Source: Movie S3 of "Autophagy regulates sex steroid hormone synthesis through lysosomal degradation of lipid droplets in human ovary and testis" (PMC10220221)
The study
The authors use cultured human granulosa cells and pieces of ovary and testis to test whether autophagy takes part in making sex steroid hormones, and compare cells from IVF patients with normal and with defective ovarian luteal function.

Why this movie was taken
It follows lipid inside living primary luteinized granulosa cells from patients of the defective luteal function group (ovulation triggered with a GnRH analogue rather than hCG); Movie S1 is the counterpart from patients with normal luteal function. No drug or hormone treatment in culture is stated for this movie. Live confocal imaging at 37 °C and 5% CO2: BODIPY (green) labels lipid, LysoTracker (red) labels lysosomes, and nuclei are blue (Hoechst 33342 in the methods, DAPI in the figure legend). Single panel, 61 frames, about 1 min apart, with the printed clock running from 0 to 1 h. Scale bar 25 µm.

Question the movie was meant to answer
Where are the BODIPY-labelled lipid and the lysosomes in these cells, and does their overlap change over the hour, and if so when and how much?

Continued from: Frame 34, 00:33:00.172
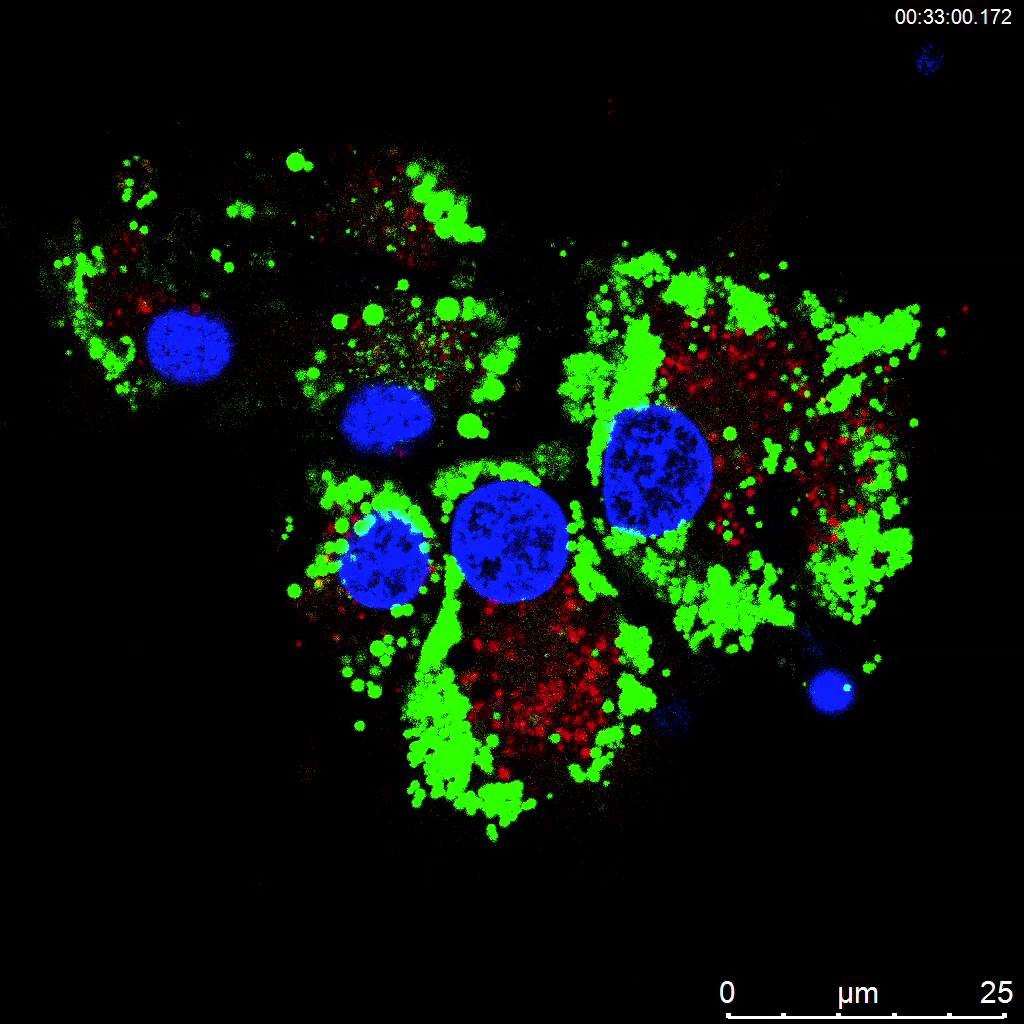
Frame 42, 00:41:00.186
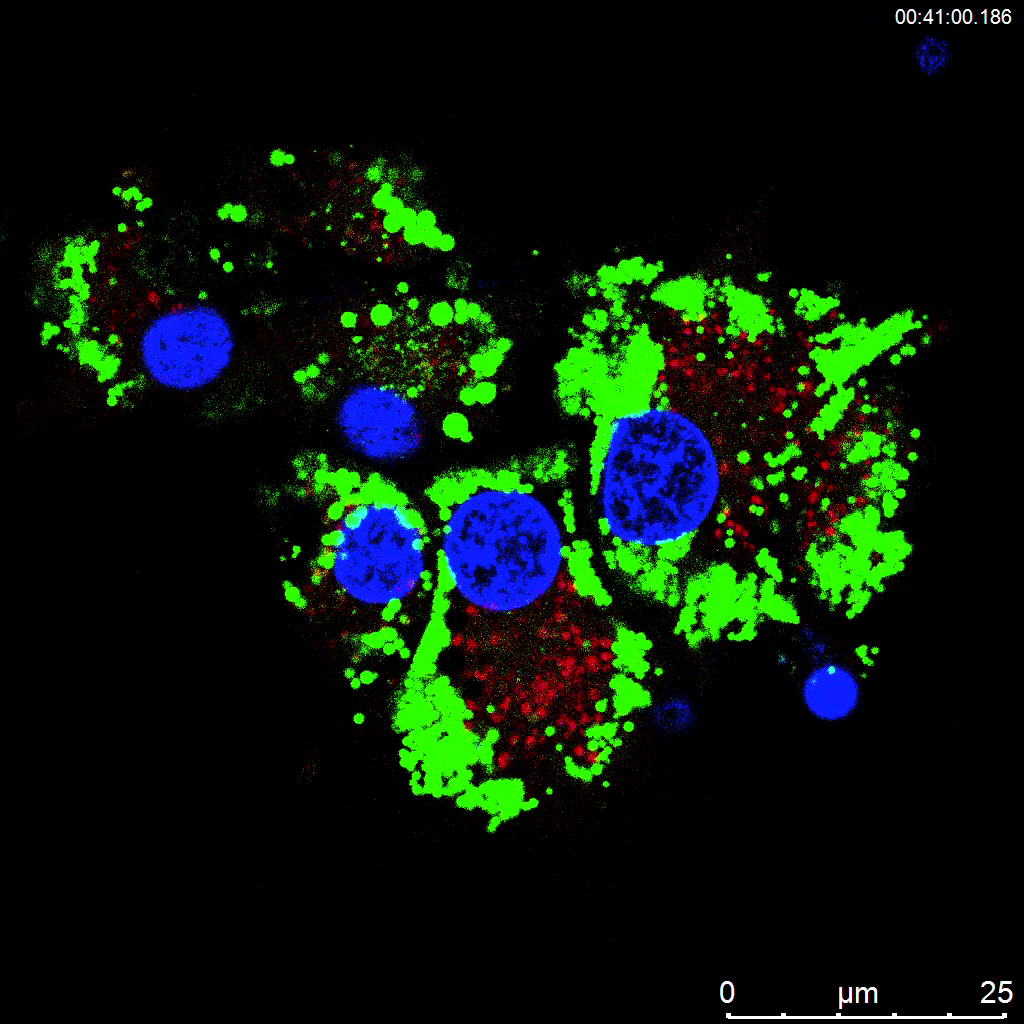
The granulosa cells repack and shift their lipid over these eight minutes while overlap creeps up slightly, to about 10% of all LysoTracker area. In the lower large cell it goes from about 2 to 5%, but BODIPY haze brightens in the cytoplasm around its lysosomes as much as on them, so membrane staining or blur from above or below fits as well as delivery. Beside that cell's main bank, round vacuoles about 2 µm across exclude both dyes and are therefore neither lipid droplets nor acidic lysosomes. Beside the inner large cell's nucleus, two droplet clumps close the gap between them into one denser bank, with most of the change by about 37–38 min.

More small droplets appear where this cell meets the outer one, around the space left by the outer nucleus. Most stay distinct from nearby lysosomes. They probably entered from another depth or moved along the cytoskeleton; rapid lipid synthesis is less likely.

The elongated cell's droplet row retreats nearly 3 µm from the large cells while the nearby peripheral nucleus barely moves. That argues for local retraction, probably actomyosin-driven, rather than stage drift alone.

A few mixed specks remain at the small cell's margin. The dead body's profile widens again, so its earlier shrinkage was probably a change of depth.

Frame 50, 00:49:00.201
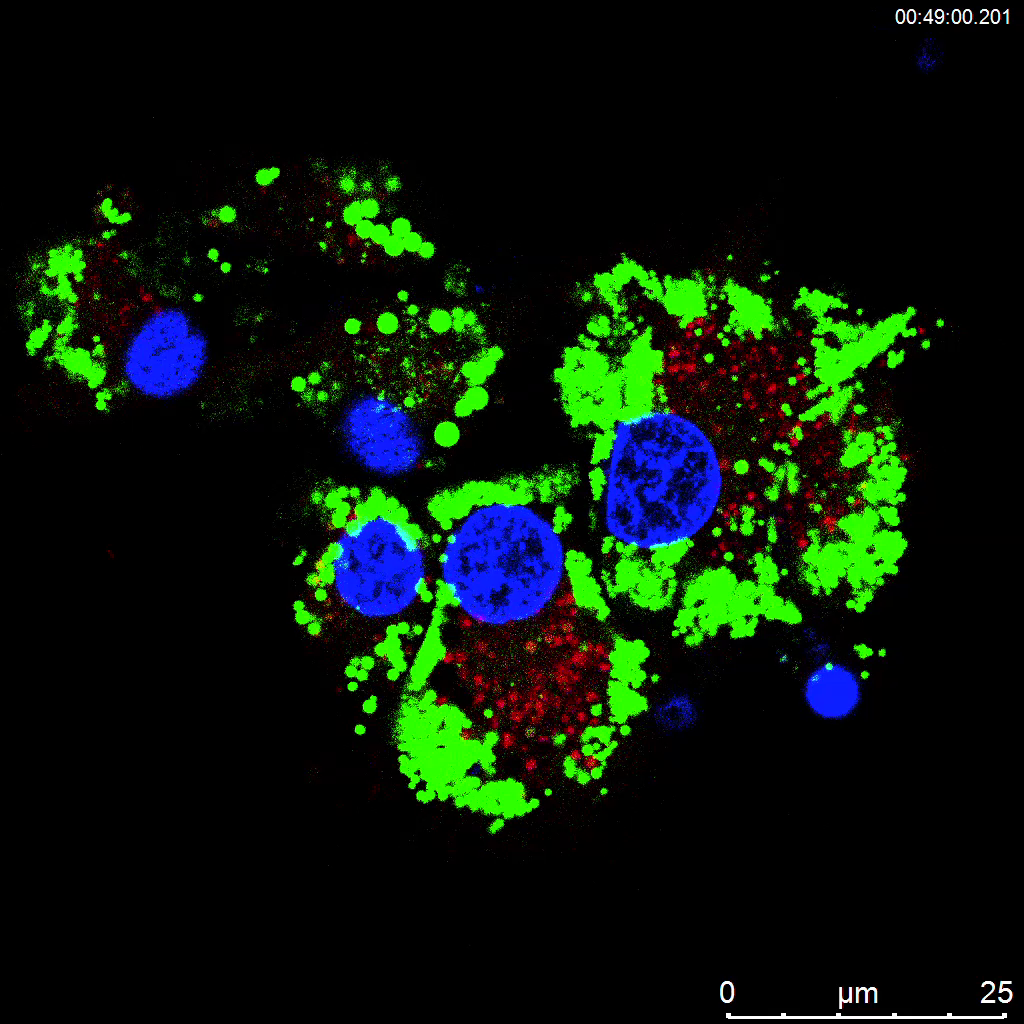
The granulosa cells show little further change in overlap by 49 min. A mixed speck at the small cell's outer droplet margin is clearer over the last few minutes, so lipid delivery looks more plausible there. In the lower large cell several lysosomes carry weak BODIPY signal, but BODIPY covers about 5% of its LysoTracker area, as at 41 min, and the cytoplasm around them is at least as bright; digested droplet lipid could look like this, and so could stained membranes or small droplets above or below. The large banks remain separate.

The elongated cell's droplet row retreats about 2 µm farther from the large cells, and the leftmost peripheral nucleus moves similarly while narrowing and tilting. The nuclei of the small cell, the lower large cell and the cell above the small one all reverse direction and shift just over 1 µm together, so the spacing of the small cell and the one above stays near 12 µm. The lower cell's far bank and the dead body barely move. A shared relaxation, probably actomyosin-based, fits this better than one cell retreating or stage drift.

Around the space left by the outer nucleus, droplets keep accumulating, from about 21 to 27 µm² of in-plane lipid, while LysoTracker area there hardly changes. Movement in depth could explain this without new lipid.

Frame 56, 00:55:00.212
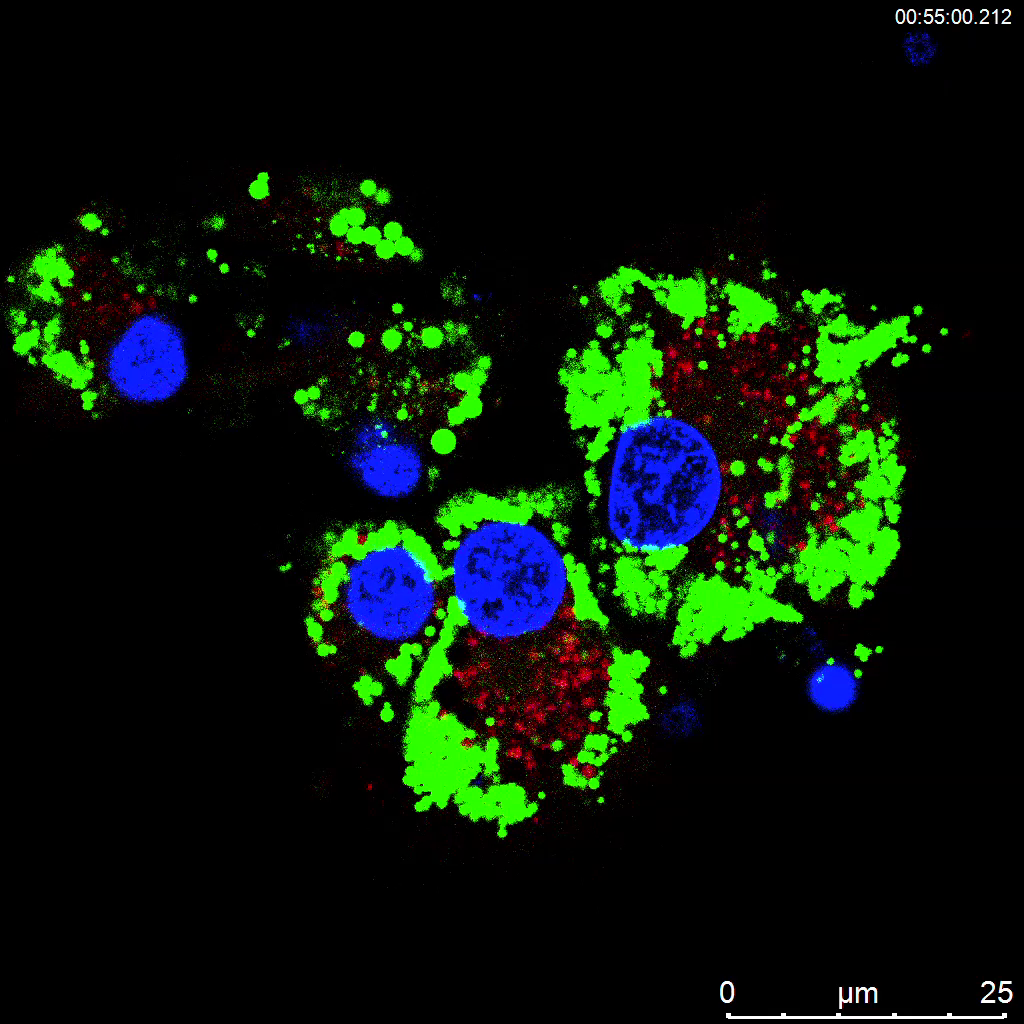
The granulosa cells keep shifting their contents, while weak lipid signal on lysosomes persists without a clear surge. In the lower large cell BODIPY covers about 5–6% of the LysoTracker area through 55 min, and individual weakly labelled lysosomes come and go from frame to frame; the cytoplasm around them stays at least as bright, so this does not show selective loading. Mixed specks remain at the small cell's outer droplet margin. Delivery, contact and overlap in depth all still fit.

The peripheral nucleus above the small cell moves just over 2 µm toward it, while a large droplet in the same cell shifts less than 1 µm. Its near end stays bright, but its far end fades as droplets overlie it. Local nuclear repositioning and tilt, probably through cytoskeletal forces, explain this better than stage drift. The small cell's nucleus moves about 2.5 µm the same way, so the two keep their spacing; the lower cell's follows by about 1.5 µm and the inner cell's barely moves.

Faint Hoechst/DAPI signal returns in the outer cell's gap, supporting movement in depth rather than nuclear death. Another faint nucleus begins to appear from about 53 min between the leftmost cell and the cell above the small one.

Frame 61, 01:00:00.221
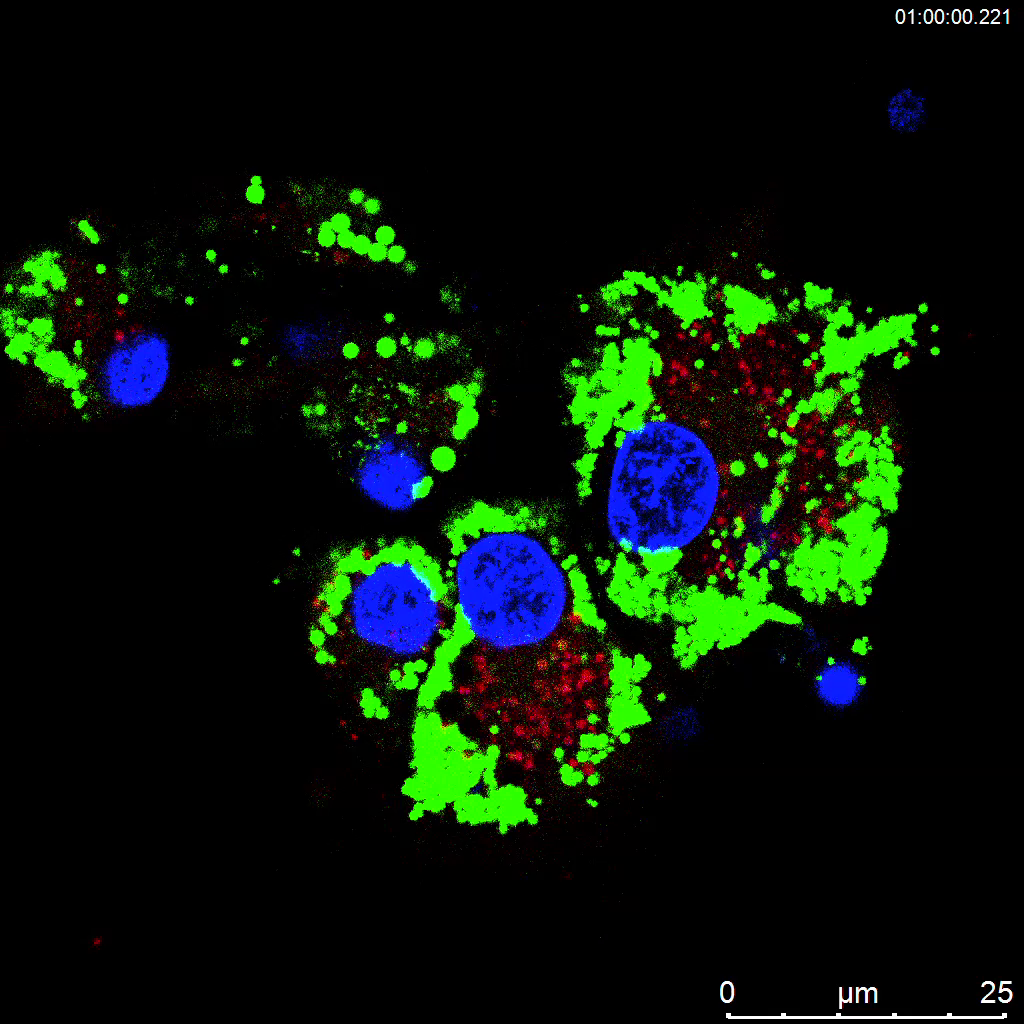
The granulosa cells end the hour with lipid still mainly in marginal and perinuclear banks and lysosomes mainly in the cytoplasm inside. Overlap has nonetheless edged up: about 12% of LysoTracker area now carries clear BODIPY, against about 4% near 8 min, and 7% against 1% in the lower large cell, where some lysosomes abut the bank. Sites 1.6 µm from lysosomes carry BODIPY about twice as often, and they have risen as well, so the increase follows more lipid in the plane and more cytoplasmic haze rather than selective loading. Low overlap would fit weak lipophagy, but rapid lysosomal digestion could look the same; flux would need to be measured with lysosomal degradation blocked.

A droplet beside the peripheral nucleus above the small cell, in view since about 54 min, overlaps its edge from 58 min. It probably presses into a dent or lies above or below the nucleus.

The nuclei of that cell, the small cell and the lower large cell move together by another 1–1.5 µm, while the lower cell's far bank shifts less than 0.5 µm, again suggesting shared cytoskeletal repositioning. The leftmost nucleus narrows, probably by tilting or moving in depth, and the faint nucleus beside it brightens as it enters the plane.

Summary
Luteinized granulosa cells make progesterone from cholesterol, partly stored as ester in lipid droplets. Cytosolic lipases can free it, as can lysosomes after lipophagy; mitochondria then begin steroid synthesis. At 0 min, three large cells hold dense BODIPY-labelled banks at their margins and beside nuclei, with lysosomes crowded inside. Smaller neighbours carry discrete droplets and fainter lysosomes. This layout lasts the hour.

In-plane lipid falls by about a quarter by 4–8 min, then rises by about 60% to 47 min, too reversibly to be read as net lipolysis or synthesis; a change of plane or packing, or continuing dye entry, is likelier. The outer large cell's nucleus narrows from about 21 min and leaves the plane by about 31 min, with many of its lysosomes; faint DNA signal returns by 55 min, so it probably moved in depth rather than died. Droplet clumps close into a denser bank beside the inner nucleus by 37–38 min. The nuclei of the small cell, the cell above it and the lower large cell move together one way from about 18 to 33–40 min and then back. Uneven size of this motion suggests shared cytoskeletal tension, though nothing here tests actomyosin.

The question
Most BODIPY-labelled lipid lies in marginal and perinuclear droplets, while most lysosomes lie in the cytoplasm inside; 0, 13, 27, 41 and 60 min all show this. The share of LysoTracker area carrying clear BODIPY is about 5% at the start, 4% near 8 min, 10% by 20–23 min, 8% near 33 min and 12% at the end. The outer large cell contributes the earlier rise (5 to 25% between 8 and 21 min, then about 20%), and the lower large cell a slow one (1 to 7%, mostly after 33 min). The overlap therefore increases modestly, but sites 1.6 µm away from lysosomes carry BODIPY about twice as often (13 to 23%) and rise in parallel, so the movie gives no sign of selective lipid loading.

Measured the same way, overlap goes from about 1 to 33% in Movie S1 (normal luteal function), where it slightly exceeds nearby sites after 30 min, and from about 63 to 96% in Movie S5 (normal cells with hCG and chloroquine). These cells thus show less overlap, but one field per condition cannot establish a group difference. Focus shifts, BODIPY saturation and superposition limit precision, and overlap does not measure lipophagic flux.

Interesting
1. *Droplets and lysosomes occupy separate zones.* The large cells keep this arrangement despite repacking, and lysosomes meet lipid less often than their surroundings do. Limited contact might restrict lipophagy. I am confident of the pattern, not its consequence. Volumetric imaging with tubulin and LC3 markers, with and without nocodazole or bafilomycin, could test transport and flux.

2. *Neighbours store lipid differently.* The cell above the small cell mixes fine droplets with a few large ones, whereas large cells pack banks. This could reflect luteinization stage, lipid uptake or a different cell type; in cows, large luteal cells hold many small droplets and small luteal cells fewer, larger ones [PMC7347867]. The difference is clear; its cause is unknown. Staining for perilipins, StAR, CYP11A1 and FSHR, alongside labelled-LDL uptake, would help.

3. *Droplets sit against nuclei.* BODIPY overlaps the rims of the small and inner large cells' nuclei at 27, 41 and 60 min. Droplets can indent nuclei in lipid-loaded hepatocytes [PMC10120019], and may here, though superposition is equally possible and I doubt they are inside. Z-stacks with a lamin marker, or electron microscopy, would decide.

